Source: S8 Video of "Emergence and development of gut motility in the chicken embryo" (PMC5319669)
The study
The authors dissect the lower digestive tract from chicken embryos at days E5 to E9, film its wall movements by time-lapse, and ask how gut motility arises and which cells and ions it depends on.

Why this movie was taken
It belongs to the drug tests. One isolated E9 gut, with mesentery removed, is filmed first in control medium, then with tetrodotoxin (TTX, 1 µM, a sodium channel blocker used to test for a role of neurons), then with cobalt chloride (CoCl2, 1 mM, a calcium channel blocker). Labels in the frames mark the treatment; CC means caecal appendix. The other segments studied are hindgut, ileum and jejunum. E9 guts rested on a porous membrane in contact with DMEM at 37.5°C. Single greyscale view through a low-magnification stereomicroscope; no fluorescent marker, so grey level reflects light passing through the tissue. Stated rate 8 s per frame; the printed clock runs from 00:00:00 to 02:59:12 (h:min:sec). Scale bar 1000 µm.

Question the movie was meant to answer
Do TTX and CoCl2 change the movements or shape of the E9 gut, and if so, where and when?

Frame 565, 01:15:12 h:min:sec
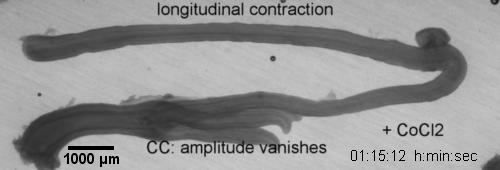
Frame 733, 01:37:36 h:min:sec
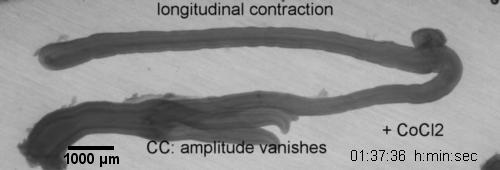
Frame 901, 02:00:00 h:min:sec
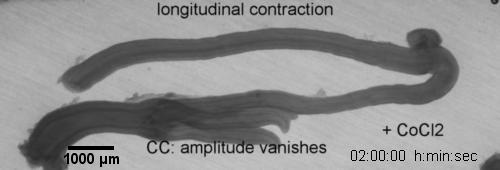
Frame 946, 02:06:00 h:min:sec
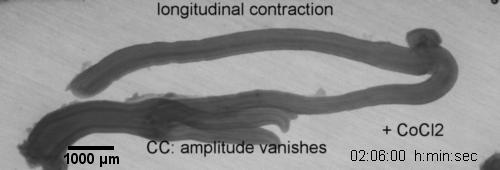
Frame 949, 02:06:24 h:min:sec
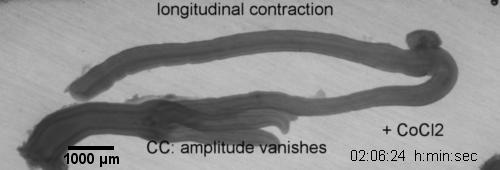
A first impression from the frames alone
Cobalt changes wave speed, wave rate and contraction depth separately. Seen (notes): ileal rings keep about 20 µm depth for two hours in 1 mM cobalt. Their speed is already about 7-9 µm/s when it can be read (control 18-25 µm/s) and then stays flat. The interval between rings lengthens in steps: about 1.2 min, 1.5 min, 2-3 min, then 3-4 min. Established: muscle contraction needs a rise in calcium, and spread needs excitation to pass between cells. Inference: three processes are being separated. Conduction drops early to a new fixed value, pacing runs down gradually, and the contractile response is spared. Simple block of calcium entry should weaken depth as well, so depth may be all-or-none and fed by internal stores, with calcium entry mainly setting the delay between cells and the pacing rate. Speed in TTX could not be read, but ring spacing was unchanged there, so cobalt is the likelier cause.

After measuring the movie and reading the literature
Gut waves slow first, then become rarer
In one embryonic chicken gut kept in cobalt for two hours, the squeezing rings of the ileum slowed to about half speed before they became less frequent, while their depth changed much less; guts without cobalt can also slow with time, so cobalt is not proven to be the cause.

What cannot be tested comes first. No E9 gut without cobalt was filmed beyond 25 min, cobalt was given after TTX, there is one such movie, and nothing images calcium. Cause and mechanism are therefore open.

The embryonic ileum moves by rings of constriction that travel along it. The first reader proposed that cobalt changes their speed, rate and depth separately. I measured wall edges in S8 and calibrated them on S6, which is this same gut's control period at 4 s per frame.

Seen, in 1 gut: in 3 of 3 ileal stretches rings slow to about 6-7 µm/s while they still arrive at about 10-11 mHz. Two stretches, the proximal and distal, reach this by 87-102 min; the middle only by 117-132 min. Control is 11-18 µm/s there, and 14-17 by a second method. The rate then falls gradually to 4.4-6.7 mHz while speed stays flat. Crowding of waves cannot explain the slow speed, because it persists as intervals more than double.

Depth is the weakest part of the note. In micrometres it holds in 2 of 3 stretches and dips by about a fifth in the proximal one. The gut widens, so relative depth, the paper's measure, is 12-44% below the 4 s control at 117-147 min in 3 of 3 stretches. Some 10-20% of this can be coarse sampling. It recovers in 2 of 3 by the end, when rings are rarest. So depth changes less than speed and rate, but 'spared' is too strong. The jejunum loses depth and barely slows. Control speed was overstated in the note, the drop is not immediate, and the rate shows no clear steps.

Time in the dish is a live rival. Two E8 guts without cobalt slow within about half an hour, from 41 to 14 µm/s (S5) and 57 to 19 (S7). In this gut before cobalt, one tracker finds almost no decline, one finds 14% and one finds 31%. I put cobalt as main cause at 0.45. Internal calcium stores are untested.

The source paper already plots lower ileal rate, speed and amplitude in cobalt, n = 4 (Fig 6d), without discussing speed; its motiligram ends about 40 min into cobalt. Opened papers show L-type blockers stopping the waves and a model that treats speed and firing as separate settings.

Left as new: the order, slow first and rare later, in one ileum. It is real as a description, partly plotted already, and unproven as an effect of cobalt.

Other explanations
1. Time in the dish (settling, temperature, oxygen, run-down). FOR: S5 (E8, no drug) 40.8 to 13.9 µm/s over 33 min with depth 15 to 7 µm; S7 (E8, calcium restored) 57 to 19 µm/s, of which 25.5 to 18.8 at fixed 10 µm depth. S6, this gut, falls 16.6 to 14.3 in a check and 13.2 to 9.1 in a check (8 s sampling). AGAINST: S6 is flat in a check (17.7 to 17.1); S8 TTX is not slower than late control. Those E8 speeds start higher and end near the E9 control value, so settling is possible. About 0.4 as main cause of slowing.
2. Geometry: about 12% shortening explains only a small part. About 0.05 alone.
3. Sampling or tracker artefact. The ring tracker reads S6 late control as 9.1-11, against 14-17 by ridge linking, so the size of the fall is uncertain: between about 30% and 60%. The late slow speeds are also seen by slant-stack. About 0.05 for the whole effect. Optics changed with the medium, weakening before/after depth comparisons.
4. Longer rest restores depth. Compatible with relative depth recovering after 147 min in 2 of 3 stretches; not excluded, and a rival to 'all-or-none'. About 0.3 as a contributor.
5. Change of sources or direction: direction shifts (fraction toward hindgut 0.84 early control, 0.12 at 105-135 min), but slow speed persists when both directions return. The middle stretch stays fast to about 102 min, perhaps because waves start or meet there. About 0.1.

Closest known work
PMC5319669 (source, opened) is nearest: same gut, same drug; plots lower ileal rate, speed and relative amplitude. Left as new: slow speed precedes rate loss in this one gut, and speed then stays flat for over an hour. My relative depth agrees with it in direction but the fall is smaller or partly reversed. It quotes Roberts et al. (mouse, not opened) that CoCl2 abolished peristalsis.
PMC11458798 (opened): embryonic mouse midgut; nifedipine abolishes calcium waves at once; enoxolone raises frequency then amplitude fades; ML-7 cuts wave speed 356 to 24 µm/s. Same: a drug can change speed strongly. Different: species, drugs, no order of rate and speed under cobalt.
PMC12373395 (opened): chick hindgut organoids; 1 µM nifedipine stops contraction and ICC calcium transients; speed not the subject.
PMC9465477 (opened): chick wave model with speed, firing probability and refractory time as separate parameters; no cobalt data.
PMC6826228: tried, not in the open collection. Chevalier 2020 not opened. Searches 15-20, 24, 28, 30 and 36 found no cobalt kinetics; work outside the open collection is possible.

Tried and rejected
Ridge linking works at 4 s but fails on 24 s data, so S8 used constant-velocity ring triplets, checked on S6 sampled at 8, 12 and 24 s; these read slower than ridge linking, and S6 shows decline (13.2, 11.4, 9.1 at 8 s; 14.5, 12.8, 10.9 at 24 s). Slant-stack was unusable for fast mixed waves but gave 6-9 µm/s late in cobalt. Pooled depth hid a proximal fall seen by stretch, so the claim of unchanged depth was narrowed. Last bin 177-187 min is cut off by the movie end. The no-calcium stretch of S7 is spliced and could not serve as a zero-depth control. The mesentery-tag tracker failed after about 150 min. Tests needed but impossible here: time-matched gut without cobalt, cobalt without TTX, washout, dose series, calcium imaging, store and gap-junction blockers.

